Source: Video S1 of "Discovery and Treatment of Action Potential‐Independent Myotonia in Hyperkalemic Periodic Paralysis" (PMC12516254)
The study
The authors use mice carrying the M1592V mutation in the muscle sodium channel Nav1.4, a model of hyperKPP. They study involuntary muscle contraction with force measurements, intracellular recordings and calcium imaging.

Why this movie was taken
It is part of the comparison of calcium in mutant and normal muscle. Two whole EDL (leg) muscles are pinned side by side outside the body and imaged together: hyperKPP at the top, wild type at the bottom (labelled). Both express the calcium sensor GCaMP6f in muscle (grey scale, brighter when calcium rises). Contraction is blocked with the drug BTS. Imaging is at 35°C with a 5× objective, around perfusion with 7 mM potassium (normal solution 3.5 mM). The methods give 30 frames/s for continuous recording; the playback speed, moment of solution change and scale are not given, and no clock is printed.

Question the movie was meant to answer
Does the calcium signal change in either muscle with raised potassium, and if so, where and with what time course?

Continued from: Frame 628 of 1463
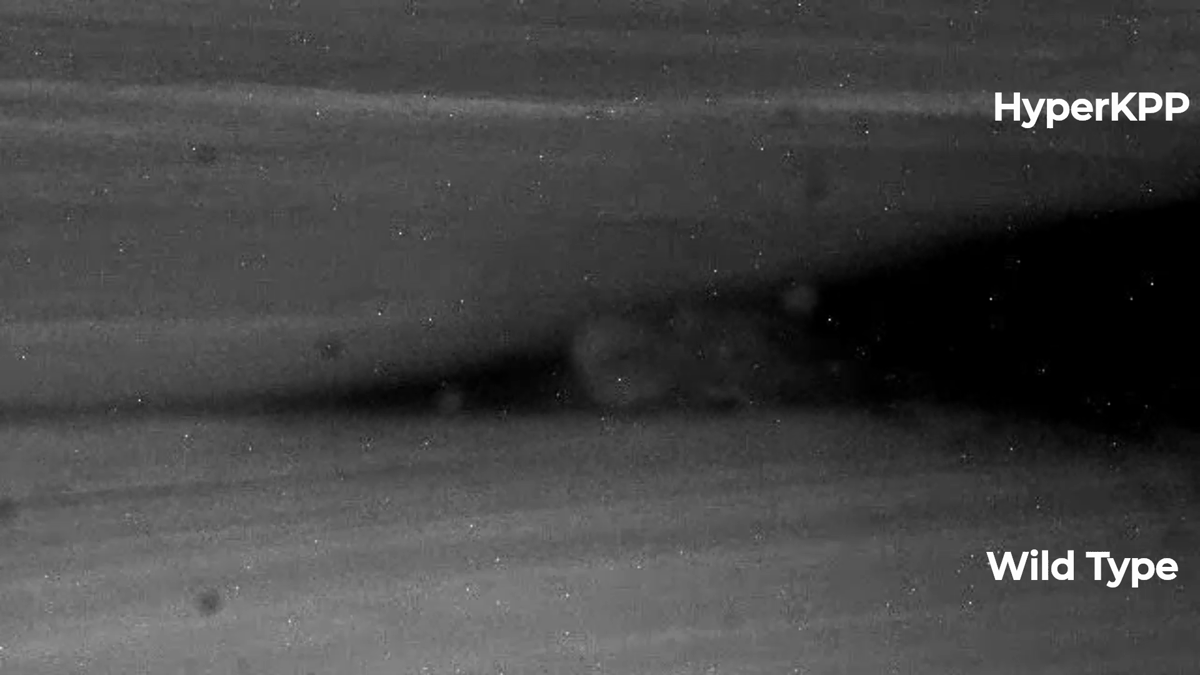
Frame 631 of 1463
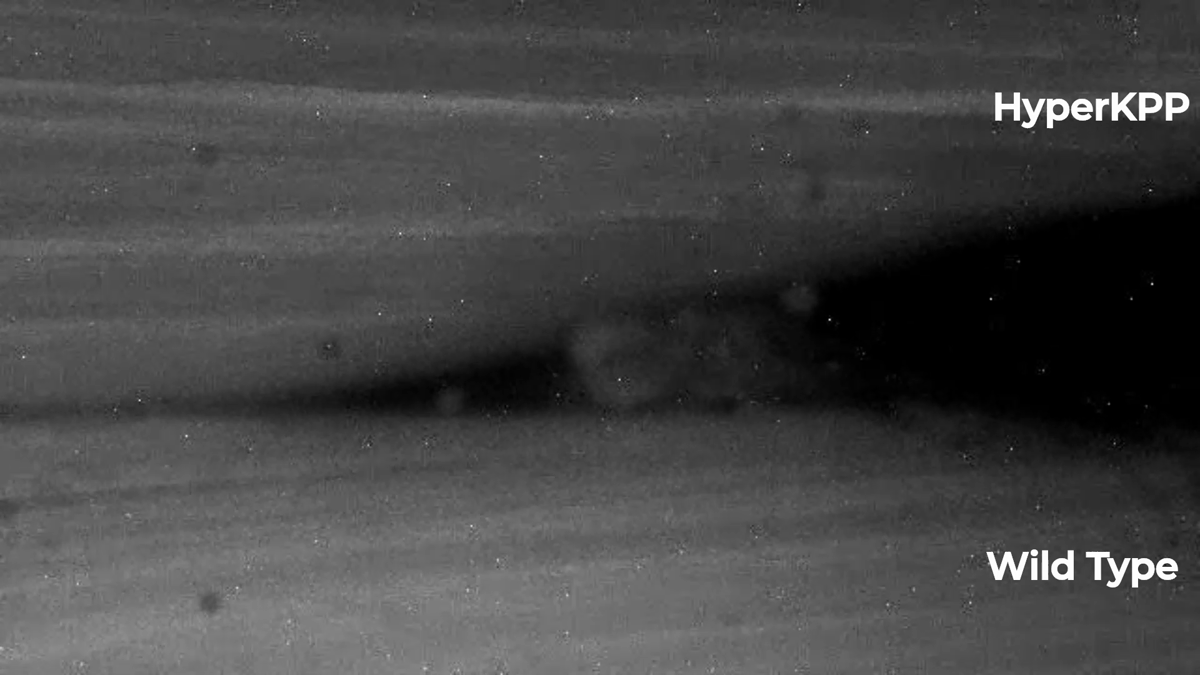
A hyperKPP fibre, or small bundle, between the persistent outer stripe and the free-edge glow has abruptly released calcium again. Its territory was as dim as its neighbours, yet within two or three frames a band appears along more than half the visible muscle, fading toward one end. The free edge and wild-type fibres barely change, so a focus shift alone is a poor explanation, although some fine contrast may come from video compression.

The band lies at or beside the place where the long-plateau fibre probably went silent. If it is the same fibre, that silence was a pause, not the lasting inactivation I considered: enough Nav1.4 channels had recovered to fire again, and the sarcoplasmic reticulum still held releasable calcium. If it is a neighbour, this is fresh recruitment. Either way, the muscle's quieting was not a one-way passage into paralysis.

The rapid onset along the fibre again favours propagated firing opening RyR1, but voltage is unseen. Wild-type fibres show no comparable rise.

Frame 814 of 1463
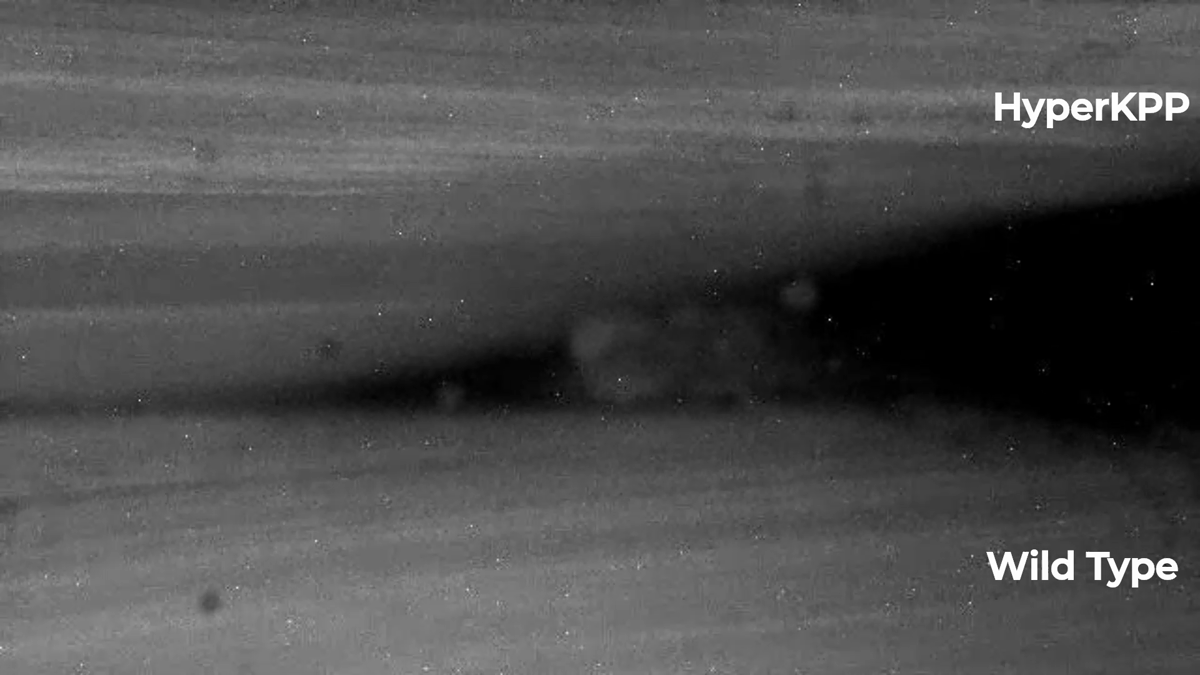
One hyperKPP fibre turns from a weak, steady glow into strong rhythmic calcium pulses, and then a whole group of outer fibres joins. The band that appeared in my last note holds almost constant for about 70 frames. From about frame 702 it pulses to roughly one and a half times that level and back, some dozen times before the end, lighting its whole visible length each time. The steady glow probably marks a fibre held partly depolarized, with a little release, before it begins to fire; an overlapping neighbour could also supply the glow. Each pulse fits one action potential or a short burst opening RyR1, with SERCA clearing calcium in between.

The rest of the muscle stays relatively quiet until about frame 770, when outer fibres begin to flicker. Near frame 795 a group farther in, between the outer stripe and the pulsing fibre, switches on within about three frames as several parallel bands and holds a plateau. Wild-type fibres show no comparable rise.

The lull therefore was not lasting inexcitability: these fibres kept, or regained, enough available Nav1.4 and releasable store calcium. Because the fibres are not electrically coupled, their clustered onset suggests a shared influence, perhaps accumulating potassium, though the bath change is unmarked.

The free edge also moves slightly away from the wild type, so residual force or rolling may have changed which fibres are in view.

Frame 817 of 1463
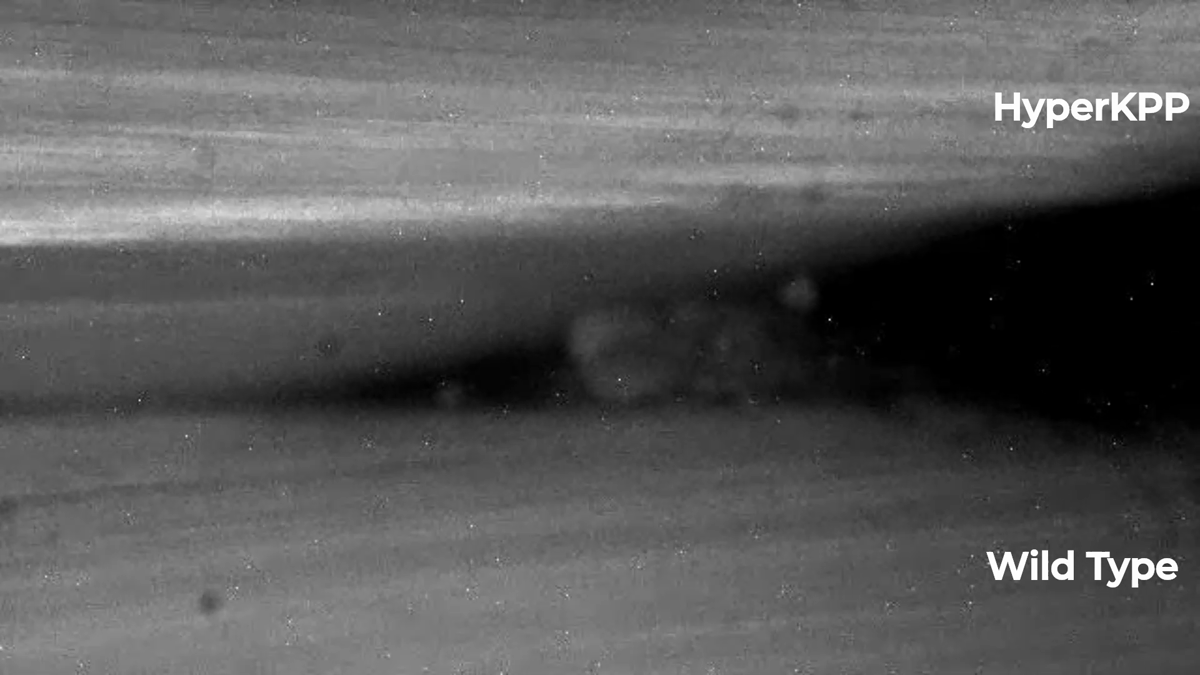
A large part of the hyperKPP muscle releases calcium at once, the most abrupt change so far. Within three frames the strip just inside the active outer group, reaching in to the fibre that had been pulsing, nearly doubles its signal and becomes the brightest band in the muscle. It reaches across much of the visible length and weakens toward one end. The outer fibres all brighten too, by less. The new activity stops at a sharp border with a still-dark inner neighbour, while the free edge barely moves, so rolling or refocusing explains it poorly.

The onset fits propagated firing that opens RyR1 along each fibre. The wild type gains only about two per cent, evenly across its fibres, which is best explained by light scattered from the bright mutant muscle and is far too small for brighter illumination to cause the surge.

Activity has therefore spread to contiguous fibres but stopped at a cell boundary. Potassium released by firing fibres may help depolarize adjacent ones, which would suit a sudden joint onset, though similar thresholds or bath exposure could also cluster them.

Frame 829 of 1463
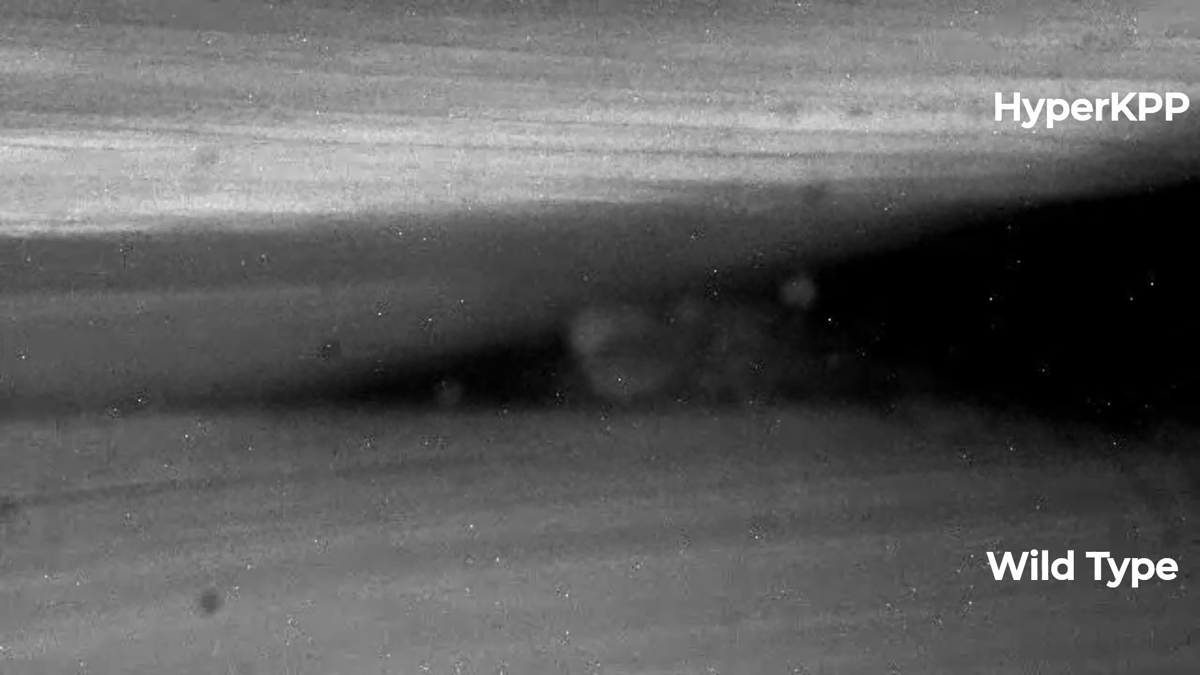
Calcium release in the hyperKPP muscle is spreading through the group rather than staying concentrated in its newest member. The band that lit last stays bright for about eight frames while fibres just outside it brighten; by the end they form a broad, nearly even zone, with thin dark lines marking borders between parallel fibres. Wild-type fibres stay at baseline, so this is not brighter illumination. Several neighbours are probably firing and opening RyR1 together, with potassium lost by active fibres perhaps helping, although a shared threshold would look similar.

In the last few frames the inner border of the active zone moves away from the wild type, more than the faint inner band does, and the newest band narrows and dims. Its innermost fibres may have stopped releasing calcium, or active surface fibres may have slid over quieter ones through residual force despite BTS. The stable cell boundary I inferred in my last note is therefore less certain.

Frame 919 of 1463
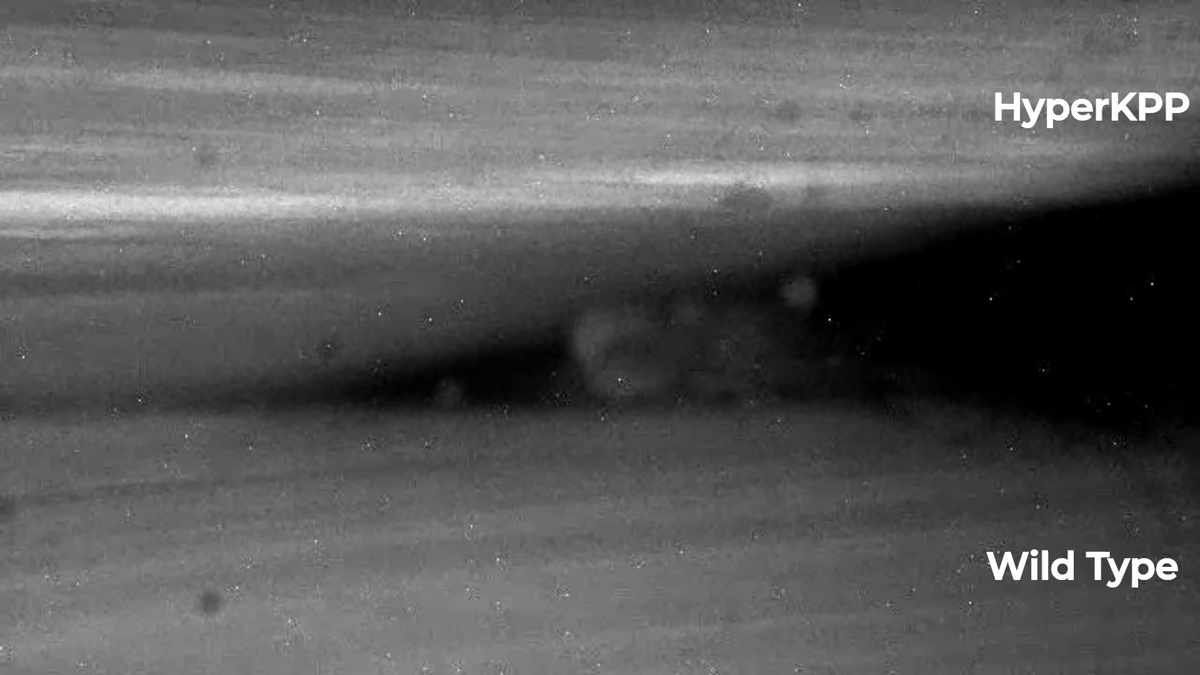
Calcium release in the hyperKPP muscle contracts from a broad group of fibres to a few near its inner border. The broad zone stays active for about 60 frames, and many of its fibres pulse rather than hold steady, at depths and moments that differ across the zone. Near frame 880 fibres along its inner border step up strongly along most of their visible length. About ten frames later the outer fibres drop within a few frames and then keep fading, so the bright area narrows to a thin lengthwise band. The wild-type fibres stay similarly sharp and show no rise, so refocusing or brighter illumination explains this poorly.

The outer fibres have probably reduced or stopped firing, letting SERCA clear calcium, while the border fibres keep opening RyR1. Because the border fibres rose before the outer ones fell, they did not simply become more visible as their neighbours dimmed. Repolarization or inactivation of Nav1.4 could each end firing, and calcium alone cannot separate them.

Near the end, a fibre just inside the border flickers briefly and then holds a low plateau, a first step past the boundary that had contained the surge. A shared potassium rise may permit this activity, but each fibre evidently keeps its own timing.

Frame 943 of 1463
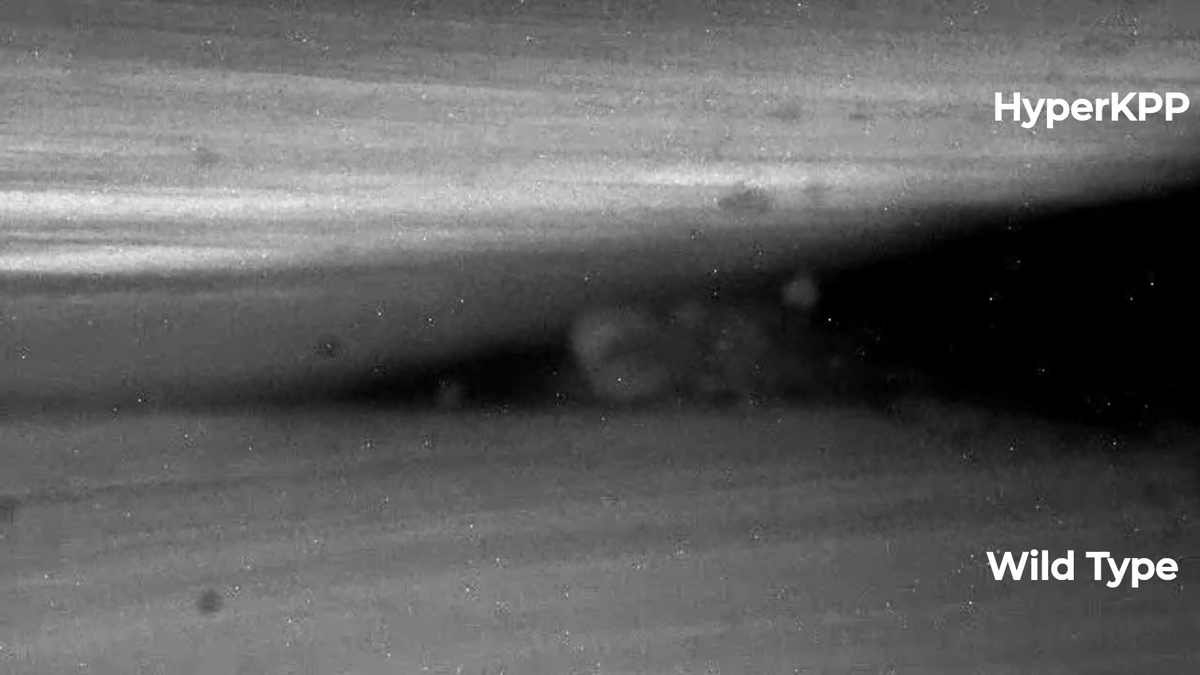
Calcium release in the hyperKPP muscle is expanding again, so the narrowing in my last note was a redistribution of activity, not the start of lasting silence. The border fibres hold their plateau throughout. For about 16 frames little else changes; then, within four frames, a fibre or small bundle nearer the free edge raises its calcium along much of its visible length and stays high. Its sharp limit against a dark inner neighbour, with the muscle edge still in place, favours recruitment of a separate cell over refocusing or sliding. The fast onset again fits propagated firing that opens RyR1.

A dimmer strip separates the new band from the border fibres, so activity did not simply pass to the adjoining cell. Potassium from active fibres may still help, but each fibre's own threshold probably decides who fires. Outer fibres also regain some calcium, suggesting renewed firing there, while wild-type fibres show no rise.

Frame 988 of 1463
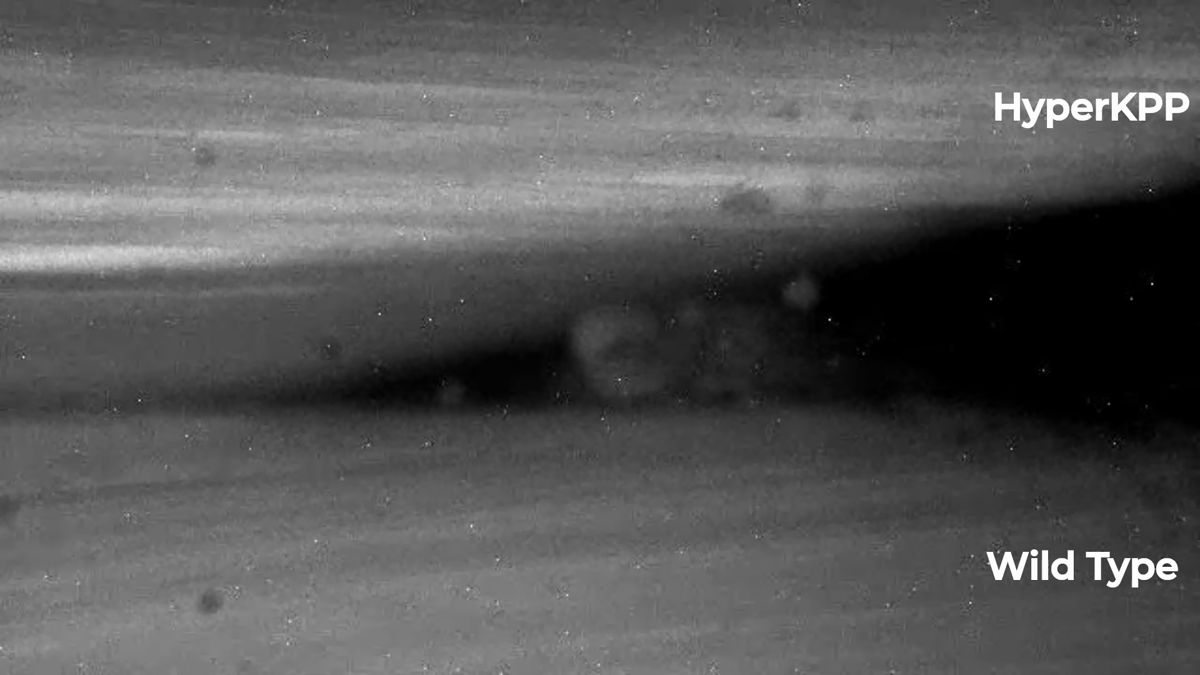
Calcium release in the hyperKPP muscle is winding down unevenly, and the fibre or small bundle recruited last is now the most active. It keeps a high, smooth plateau throughout, losing only a little signal. The border fibres just outside it ripple for about 25 frames, returning to the same peak several times; then the ripple dies away and they settle at an intermediate level. The wild-type muscle dims only slightly, so a shared optical change could explain part of the outer zone's mild fading, but not this local change.

The border fibres have probably stopped firing in separate bursts, so that the peaks disappear and SERCA holds calcium at a lower balance with whatever RyR1 release remains. That remaining glow could be faster, weaker firing or a partial depolarization, and partial Nav1.4 inactivation could produce it. The newer fibre's plateau suggests sustained drive, and its inner neighbour remains dark, so any potassium it releases has not visibly recruited that cell.

Near the end, a thin stripe re-emerges in the outer zone, possibly one fibre restarting, though video compression makes such faint detail uncertain.

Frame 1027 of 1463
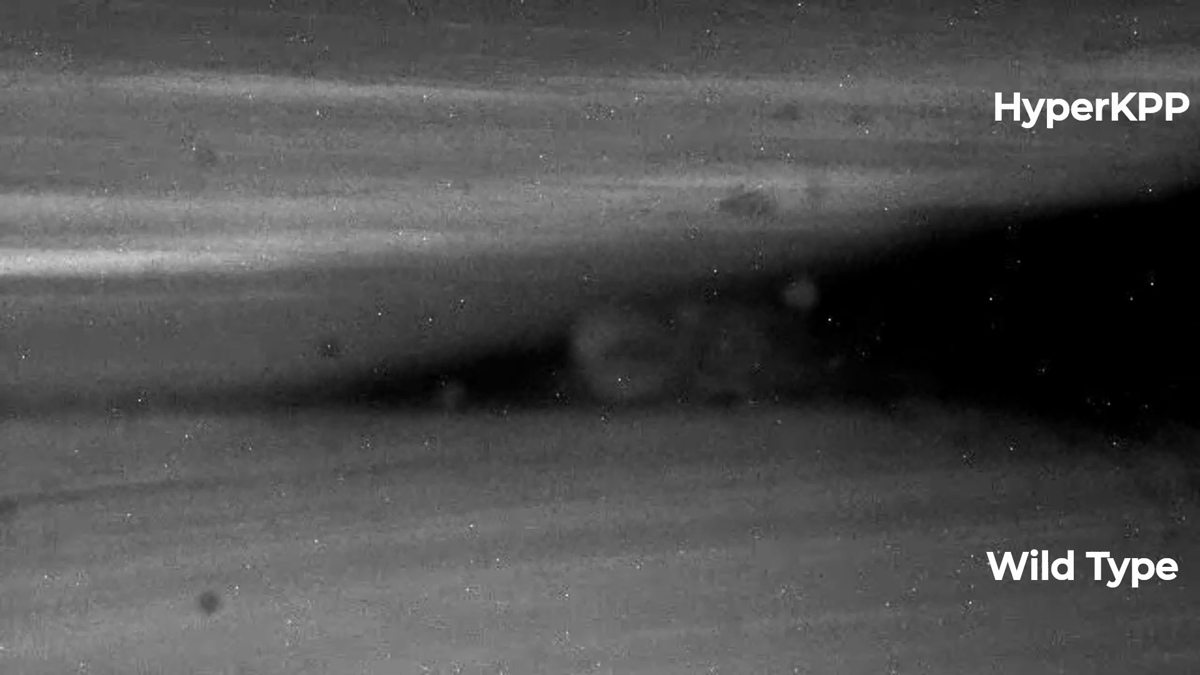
Calcium release in the hyperKPP muscle keeps narrowing to a few fibres as the outer zone quiets around them. The broad glow there fades, with a small sharper drop near frame 1007, leaving one outermost fibre or small bundle as a distinct lengthwise stripe. That stripe is not steady: from about frame 995 it pulses, bright in one frame and dimmer a few frames later, so it is an active fibre and not a compression artefact. The fibre recruited last stays high and smooth throughout, while the border fibres beside it lose some of their intermediate level.

Farther along the muscle, another stripe brightens modestly for about a dozen frames and then fades, probably a brief, weak burst. The wild-type fibres dim only slightly, so lost illumination does not explain the larger, selective decline.

SERCA is probably clearing calcium where firing has slowed or stopped. The outermost fibre's pulses fit repeated action potentials or short bursts opening RyR1, whereas the smooth fibre could be firing fast enough to fuse its transients or could be held depolarized. The staggered endings fit separate thresholds, but repolarization and Nav1.4 inactivation remain indistinguishable.

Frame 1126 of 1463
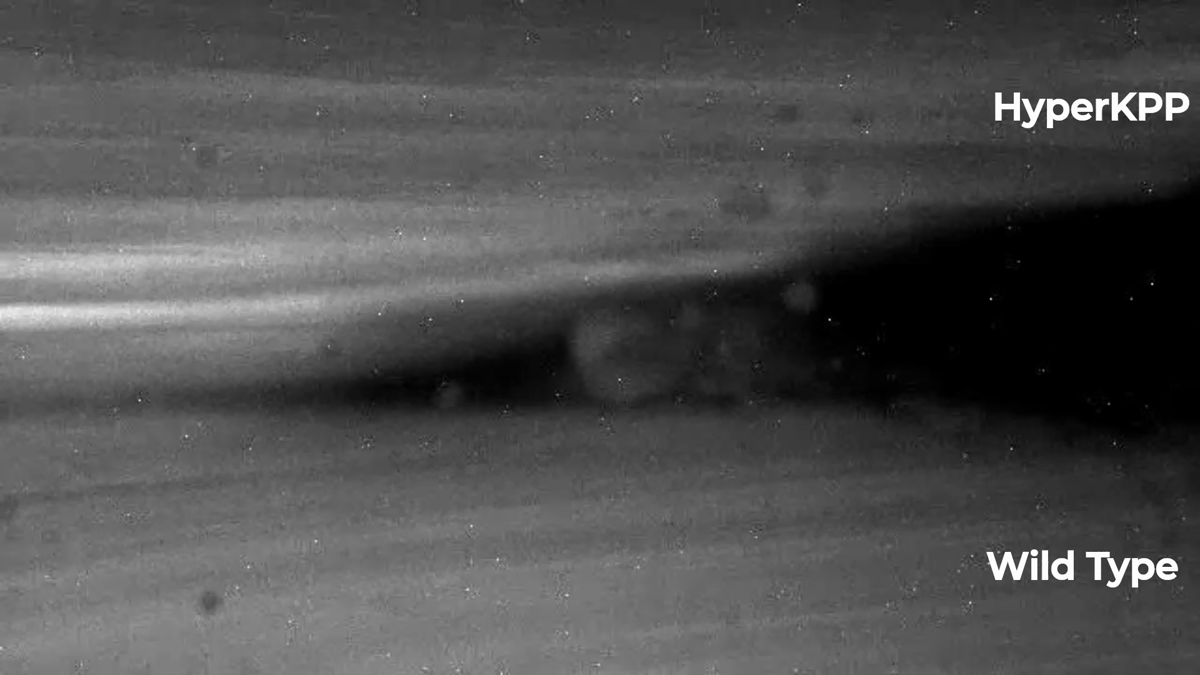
Calcium release in the hyperKPP muscle is shifting toward the free edge, into territory that had been dark. The outermost stripe keeps pulsing for about 30 frames and then fades, and the border fibres also decline. Meanwhile the territory between the last-recruited fibre and the free edge fills in by steps, near frames 1043, 1067 and 1086, each quick and then held, with weak stripes appearing within it. From about frame 1114 one fibre or small bundle there starts to pulse: it lights strongly, is back at the surrounding level within a few frames, and at the end lights again as the brightest in the muscle, with signal continuing along the tapering edge.

The held steps may be fibres switching into a weak sustained release, or active ones below focus. The pulses better fit action potentials, or short bursts, opening RyR1 along a fibre, and they begin only after the steady glow around them has risen, as if a partial depolarization came first. The free edge stays in place and the wild-type fibres show no rise, so sliding or brighter illumination explains this poorly.

The inner territory's darkness in my earlier notes was therefore temporary. Potassium from active fibres may have helped, but a dimmer strip separates the two brightest bands, so strict neighbour-to-neighbour spread is not shown.

